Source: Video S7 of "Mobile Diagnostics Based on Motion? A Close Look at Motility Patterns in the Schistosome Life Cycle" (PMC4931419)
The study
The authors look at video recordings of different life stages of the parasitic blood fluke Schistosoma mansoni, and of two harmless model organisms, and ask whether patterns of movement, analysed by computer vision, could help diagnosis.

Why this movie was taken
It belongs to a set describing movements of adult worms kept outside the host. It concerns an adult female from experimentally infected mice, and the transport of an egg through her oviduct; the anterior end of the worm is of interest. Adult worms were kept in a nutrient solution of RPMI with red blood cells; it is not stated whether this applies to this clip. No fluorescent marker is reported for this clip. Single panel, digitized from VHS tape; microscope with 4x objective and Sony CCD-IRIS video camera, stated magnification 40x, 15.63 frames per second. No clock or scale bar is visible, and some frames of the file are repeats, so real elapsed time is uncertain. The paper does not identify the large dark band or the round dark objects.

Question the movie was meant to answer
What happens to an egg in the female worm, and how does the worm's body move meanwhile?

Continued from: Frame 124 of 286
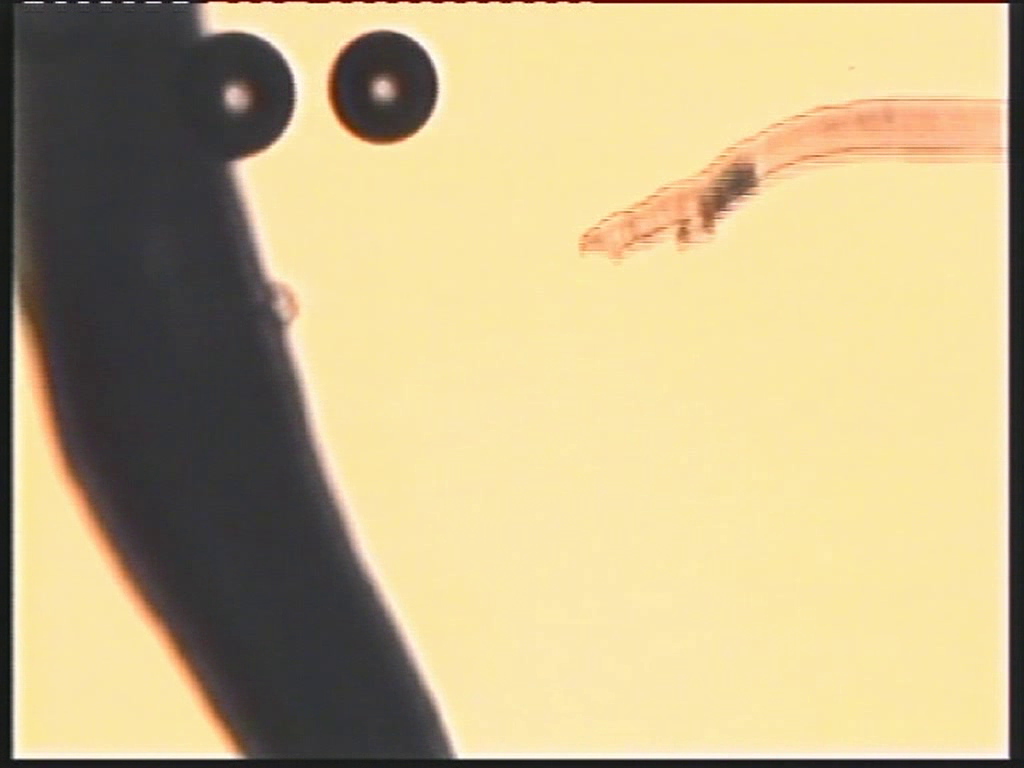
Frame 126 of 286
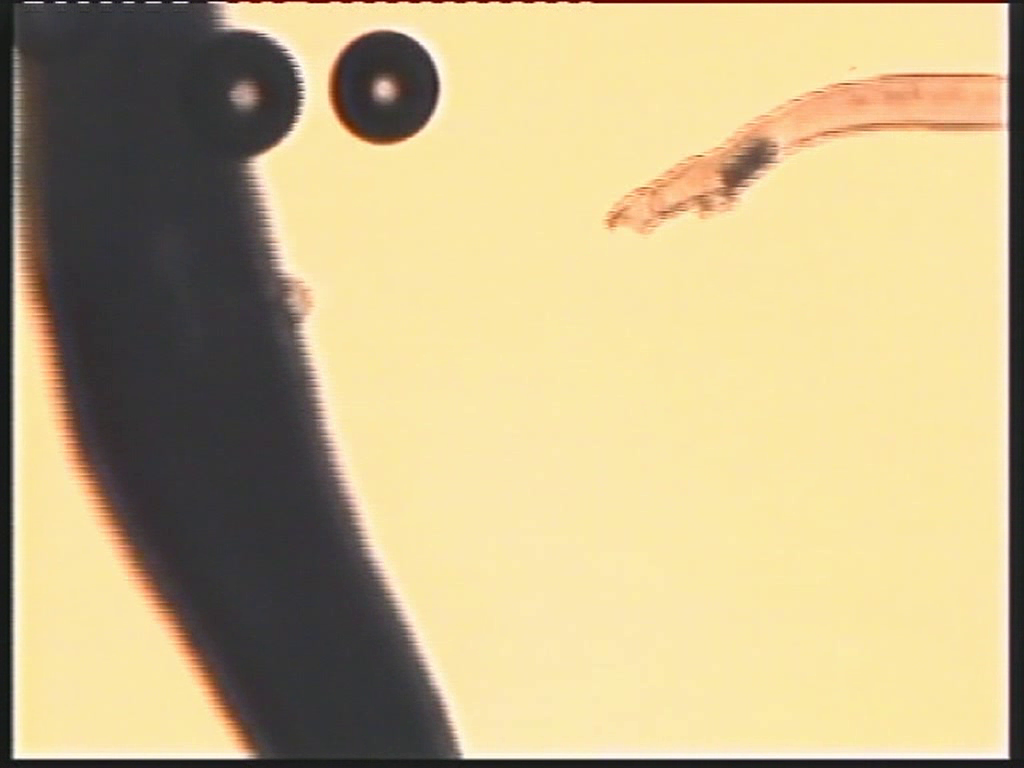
The egg stays just behind the ventral sucker, still inside the female, while her visible body is swept sideways and along the same line that the dark band moves. Oral tip, sucker and egg travel together by nearly equal amounts. The egg's distance from the tip changes too little to separate from motion blur, so transport neither advances nor reverses measurably, and no expulsion is visible.

The separate bubble stays put while the band moves, so this is not a simple stage shift. A moving band or flowing fluid could be carrying the worm. Her hind part also lifts, which active bending or a pull from her unseen body would allow, but the shared movement gives no firm evidence of muscular action.

The ventral sucker's two rims briefly flatten against her body, then reappear as a lower, lumpier projection. Its muscle may be folding the cup, but a slight roll of the body or blur would look the same.

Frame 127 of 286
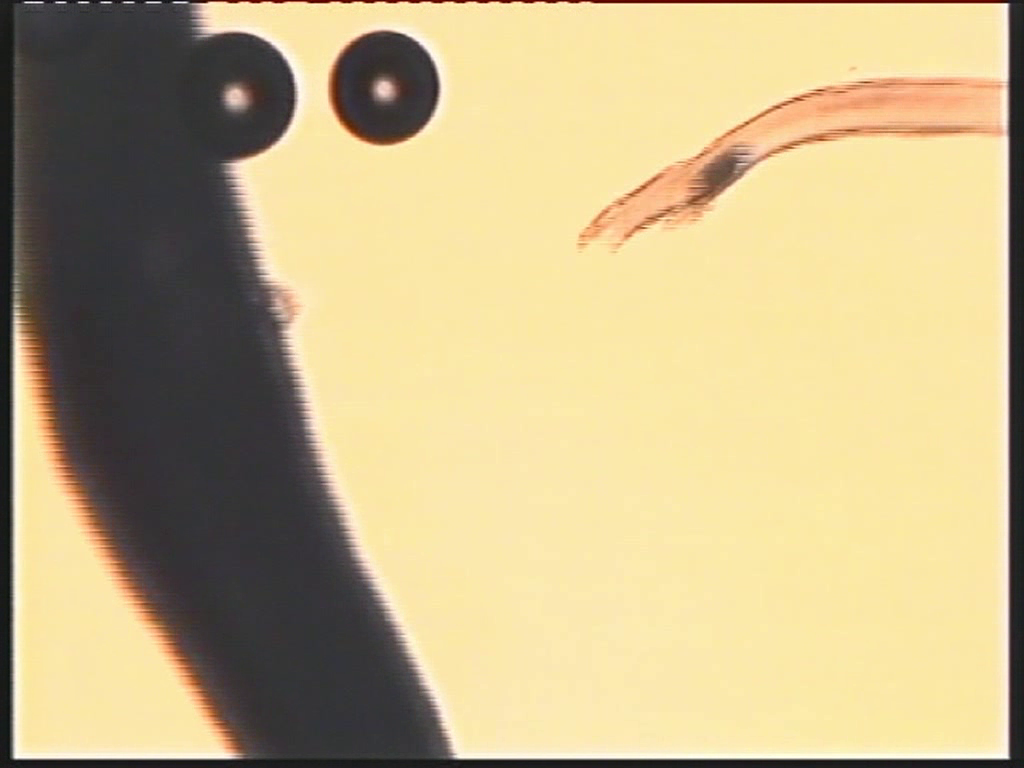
The female's front end keeps sweeping in the direction the dark band moves, and she carries the egg with her without visible transport through the duct. Oral tip, ventral sucker region and egg move by similar amounts, with the egg still inside just behind the sucker. One frame is also too short to show progress as slow as the egg's earlier advance.

Her forebody dips slightly more than the egg, steepening the bend there, while the visible hind part settles a little the opposite way from its earlier lift. One-sided shortening of longitudinal muscle could do this. But the band and its attached particle move the same way by a smaller amount while the separate bubble stays put, so fluid stirred by the band remains a good alternative.

Motion blur smears the ventral sucker and the oral lips, so the possible folding of the sucker noted before can be neither confirmed nor excluded.

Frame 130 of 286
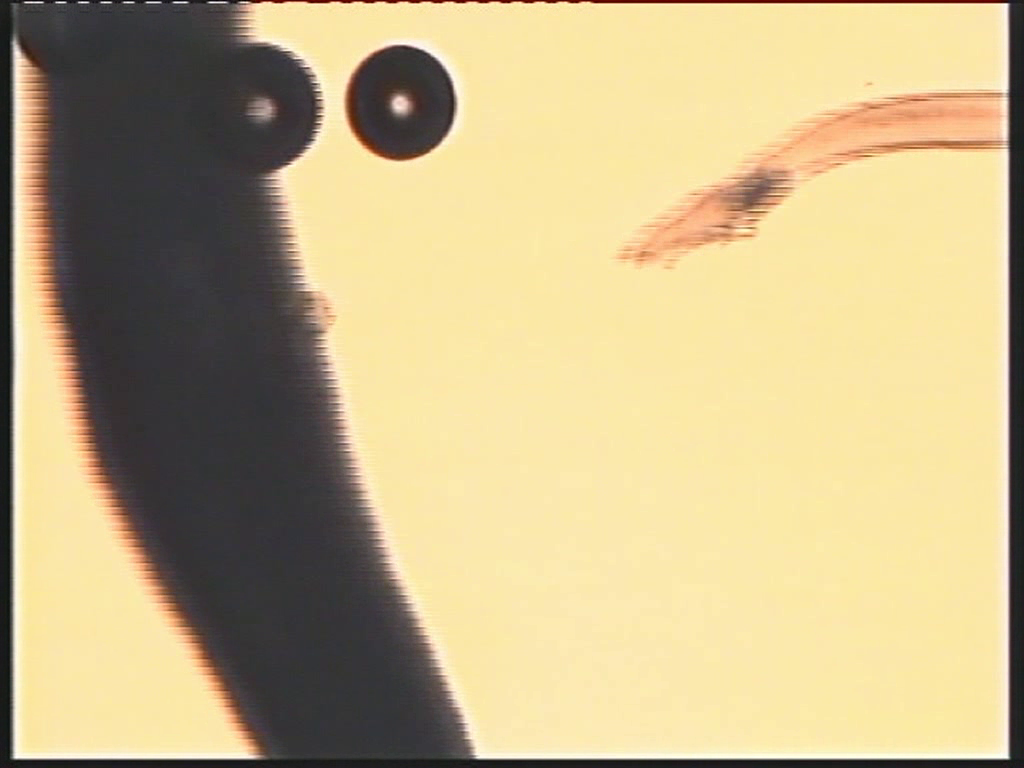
The female's visible body draws back along its own length, and the egg comes with it, still inside her just behind the ventral sucker. Part of this displacement is the preparation being moved, because the free bubble and a speck beside her body shift together by the same small amount. Beyond that shared shift, the oral tip moves about as far as the egg or slightly farther, and her visible hind part slides back by a similar amount. She is therefore being pulled or carried back nearly as one piece, with little flexing of the forebody.

Muscle in her unseen hind body could pull the visible part back this way. The tip-to-egg distance changes by no more than the motion blur, so forebody shortening is not shown. The band's edge particle also outruns the bubble in the same direction, by roughly half as much as her tip, so disturbed fluid remains a strong alternative. No advance along the duct or expulsion is visible, and the ventral sucker is too smeared to judge its folding.

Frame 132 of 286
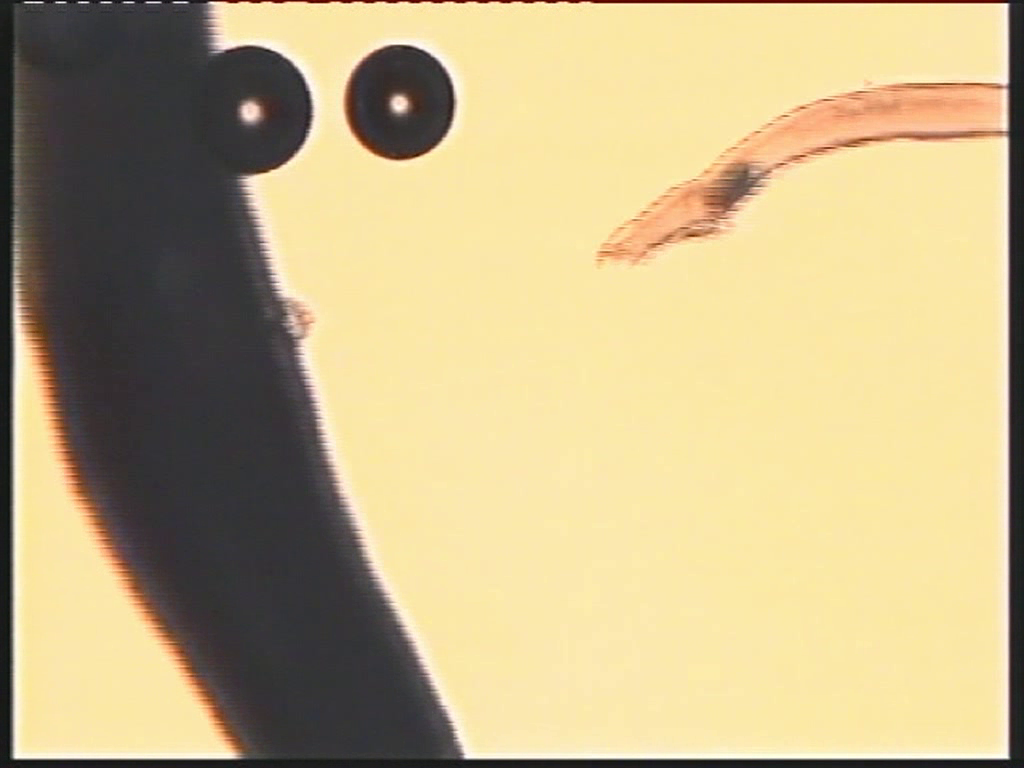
The female's visible body reverses direction: it first draws back slightly further, then sweeps forward again, carrying the egg with it. The forward phase comes when the dark band also moves that way, but by less than half as much, while the separate bubble and the speck beside her stay put. Fluid stirred by the band could contribute, but her larger movement is not explained by simply following it. Her visible hind part also rises sideways until its edge reaches that speck, which a simple along-the-body push would not predict. Longitudinal muscle bending her, or a pull from her unseen hind body, may therefore take part.

The egg remains inside, just behind the ventral sucker, and its distance from the oral tip ends close to where it began, so there is no measurable progress along the duct. With less blur, the sucker again appears as a low, lumpy projection, consistent with a folded or turned cup. A shallow dent opposite it, near the egg's front, could be a kink from bending or local circular contraction; no expulsion is visible.

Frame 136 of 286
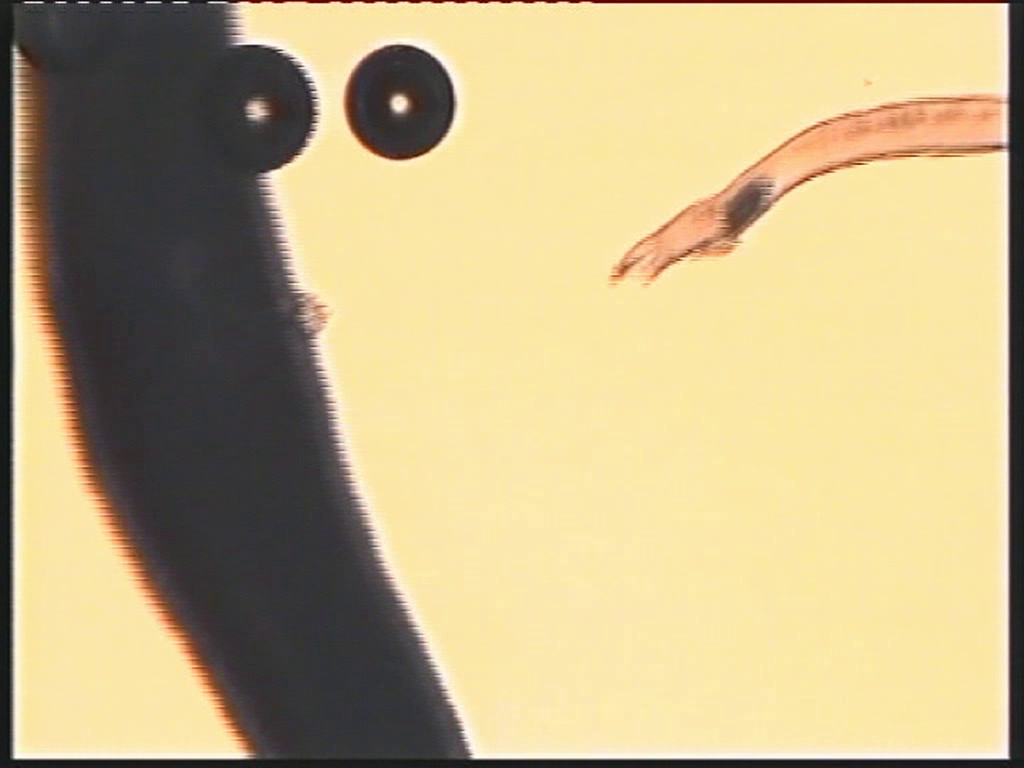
The female's front end first nearly pauses, then draws back and dips sideways, carrying the egg with it. The retreat comes late, together with a similar movement of the dark band, while the separate bubble stays put, so stirred fluid again explains much of it. Her visible hind part also settles away from the nearby speck, reversing its earlier rise. Longitudinal muscle relaxing on one side or shortening on the other could do this, as could her unseen body.

The oral sucker's lips resolve, and the cleft between them deepens toward the end. Its muscle may be opening the cup, but a slight roll of the head would expose the notch equally well. The ventral sucker is briefly lumpy, then smears into a low ridge, leaving its folding unsettled.

The egg remains inside, just behind the ventral sucker and at nearly the same distance from the oral tip. It is therefore held near the presumed genital pore, with no measurable transport or expulsion.

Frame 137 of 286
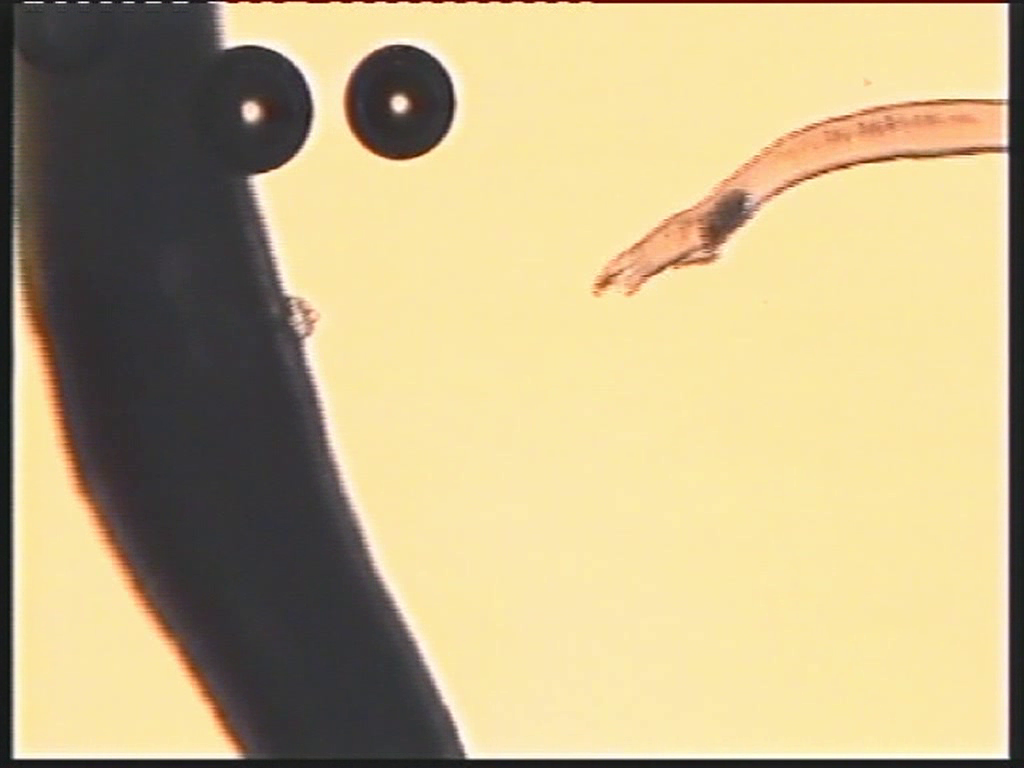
The female's front end reverses again, sweeping forward and dipping toward her ventral side. She carries the egg with her, still just behind the ventral sucker. Oral tip, sucker and egg advance by similar amounts and the tip-to-egg distance stays nearly constant, so there is no measurable transport or expulsion in this single frame. The dark band swings the same way by a smaller amount while the free bubble and the speck stay put, so stirred fluid still explains much of the advance.

The dip is graded, greatest at the oral tip, less at the egg and least in the visible hind part. This bends her forebody downward, as longitudinal muscle shortening along her ventral side would do, although flow acting on a freer front end could do the same.

With less blur, the cleft between the oral lips persists and the ventral sucker again forms a short, ragged projection. The low ridge seen just before was therefore probably smear, not a collapse of the cup.

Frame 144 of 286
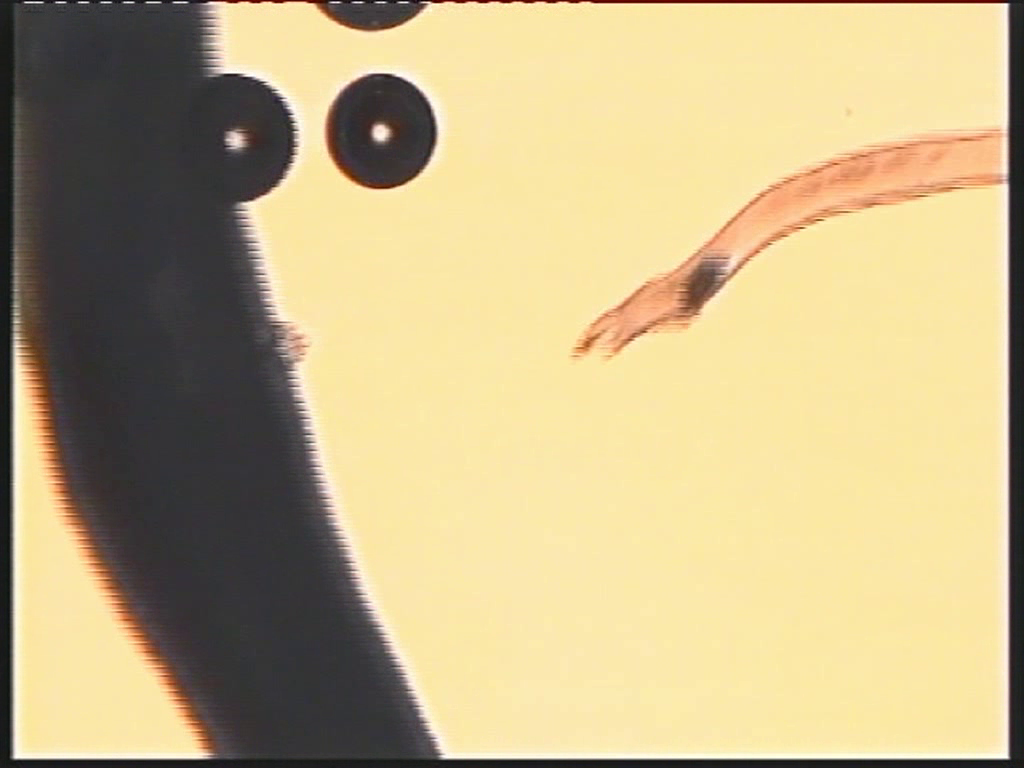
The female lowers her forebody toward her ventral side, deepening the bend behind the egg, while the egg stays just behind her ventral sucker. Her front end first draws back slightly with the band, then sweeps forward and dips before the preparation itself is moved. At that onset the free bubble is still and the band moves only a little, mostly along her body. After the later shared shift is discounted, the oral tip and egg have dipped by similar amounts while her visible hind part has scarcely moved. The hinge thus lies behind the egg, where shortening of ventral longitudinal muscle is the likelier cause, although stirred fluid acting on her free front end remains possible.

The tip-to-egg distance is almost unchanged, so no clear transport or expulsion is measurable. In the sharpest moments the egg is blunt behind and tapers in front, and its dark narrow end runs without a gap to the ventral wall at the sucker's rear rim. The dark extension noted earlier is therefore probably the egg's own leading tip, resting at or near the genital pore, although it merges with the rim. The oral lips stay parted, with no swallowing evident.

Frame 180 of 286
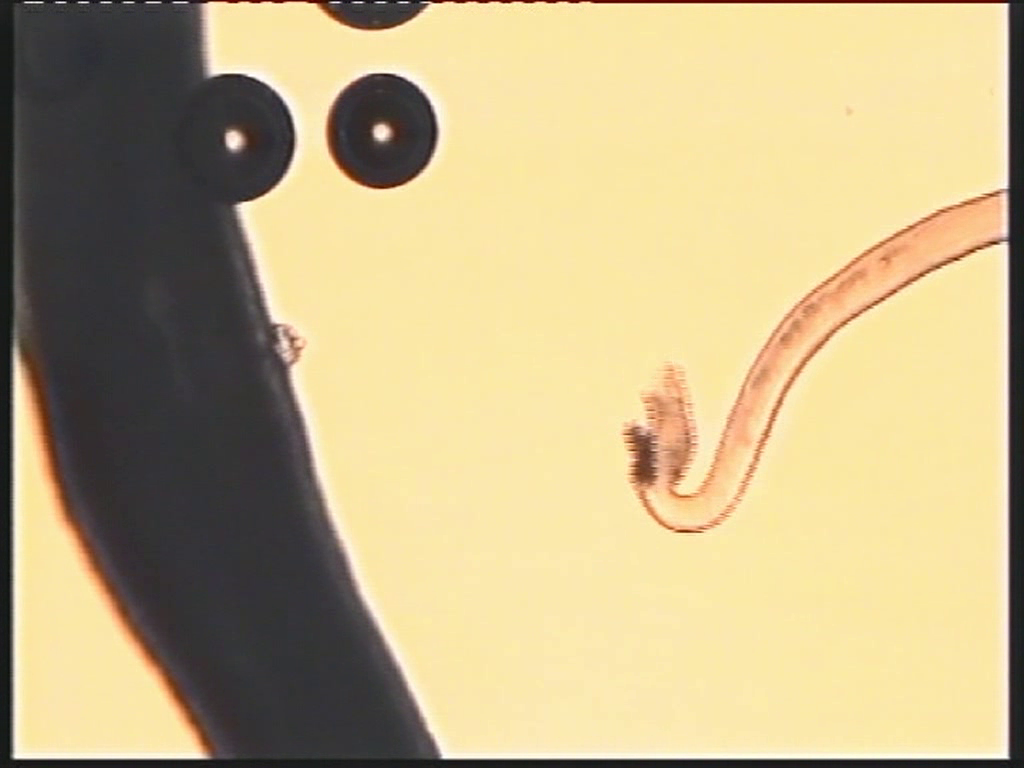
The female actively curls her forebody into a hook, and the egg's narrow front end emerges near the genital pore. Her early dip toward the ventral side gives way to a growing bend the opposite way, until the oral end points back on itself. Bubbles and band stay almost still, so shortening of longitudinal muscle on her dorsal side is much more convincing here than stirred fluid. Her hind part also moves over, so her unseen body may contribute.

The oral end draws steadily closer to the egg and cross-wrinkles show between them, consistent with forebody shortening. Behind the egg, the clear stretch lengthens, the dark granules fall back and the visible body slims by about a tenth, so the body there is probably stretching while the egg also advances.

Late in the curl, the egg's tip juts past her ventral outline just behind the ventral sucker, on the stretched outer side of the bend. Clear fluid then separates that tip from the forebody beside it, so overlap alone cannot explain it and laying has begun. Motion blur hides how much of the egg is out, and its rear end is still joined to her.

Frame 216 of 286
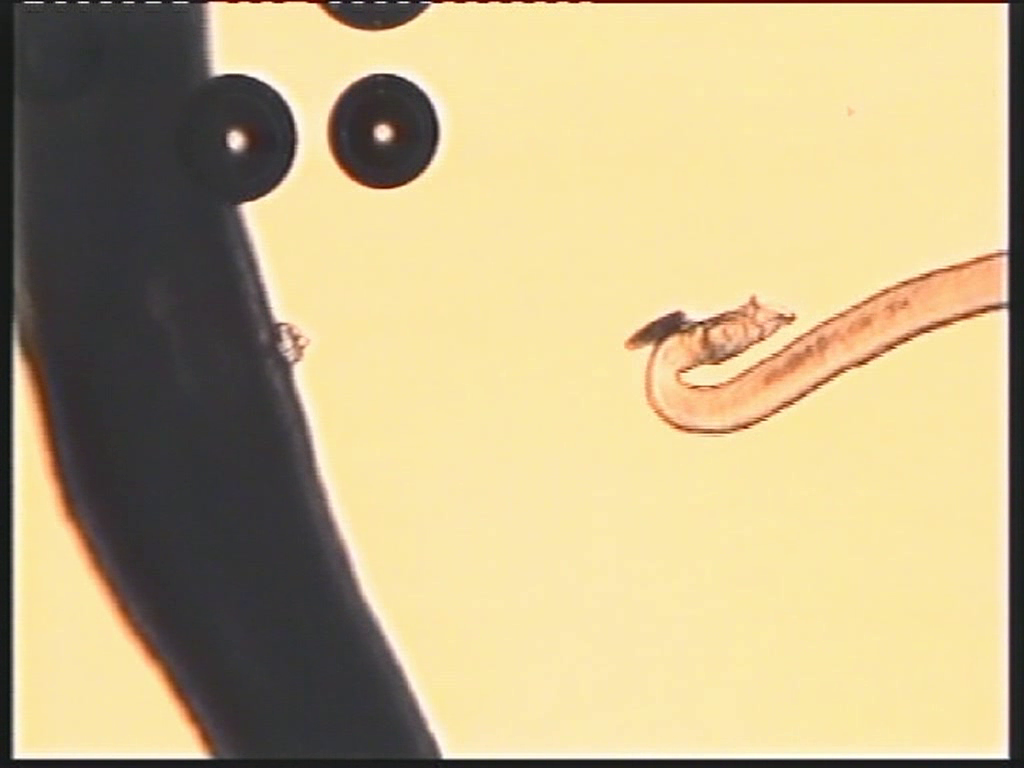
The female lays most of her egg in the first moments of this interval: it juts out at a steep angle, narrow end first, from just behind where the ventral sucker should lie, until nearly its whole length stands outside her ventral outline. It then stays attached at its blunt rear end and swings with her forebody without clear further progress. Whether that end is still in the genital pore or merely stuck to the surface, perhaps by the sucker, is unresolved.

Her forebody meanwhile becomes short, stubby and heavily wrinkled, with the oral lips flared, so strong longitudinal contraction is now convincing. This may raise internal pressure and help duct muscle expel the egg, while the sustained dorsal hook probably stretches her ventral side around the pore. Bubbles and band stay still, favouring her own muscles. Behind the bend, the dark granules return forward and her body becomes about a tenth thicker, as if that stretch is shortening again.

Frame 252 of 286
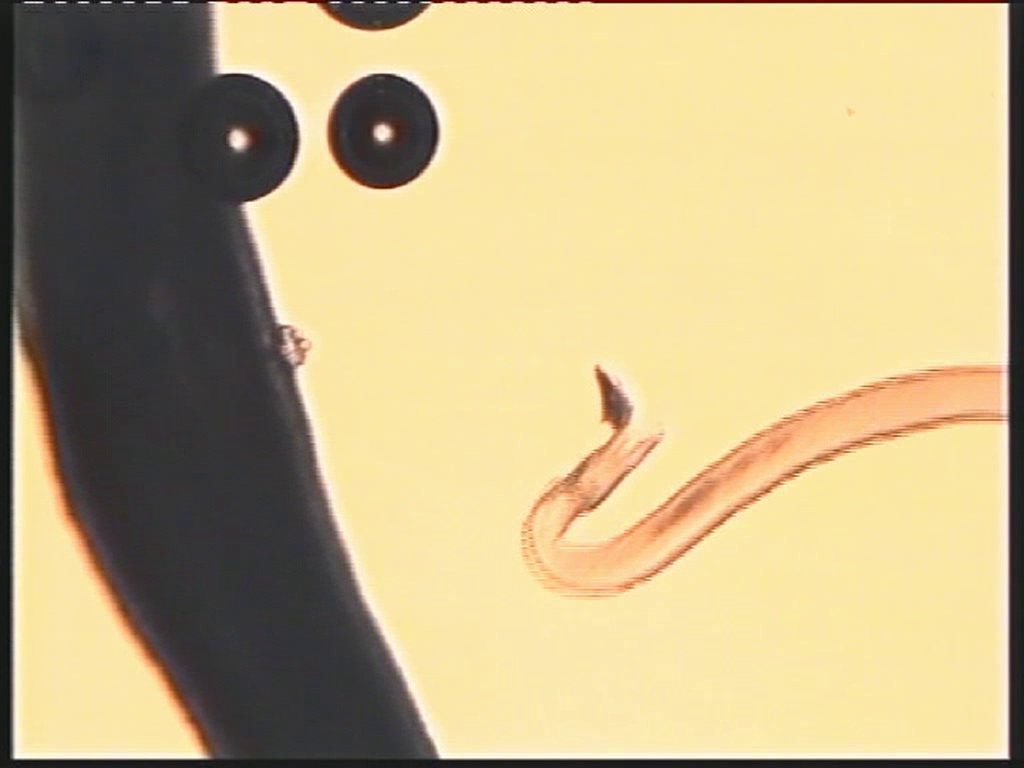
The female has now laid the egg: it is fully outside her and loses its hold near the ventral sucker as her body withdraws. At first it moves part of the way with her forebody, with its blunt end close to the sucker. A clear gap then opens between that end and the sucker region, and the egg pivots upright and shifts only about a third as far as the sucker while she pulls away, fastest at the end. Neither the genital pore nor the ventral sucker can still be gripping it. Her front end slides past beneath it, so the egg's lower end finishes beside the oral end, where contact or a thin strand cannot be excluded.

Bubbles stay still as her whole visible body, hind part included, sweeps toward the outer, ventral side of her hook, so her unseen body probably contributes. The hook opens somewhat, and her forebody ends longer and slimmer, as expected if longitudinal muscle relaxes after expulsion, though motion blur exaggerates this. A small point near the egg's lower, broader end could be the lateral spine typical of *S. mansoni*, but it is too smeared to confirm.

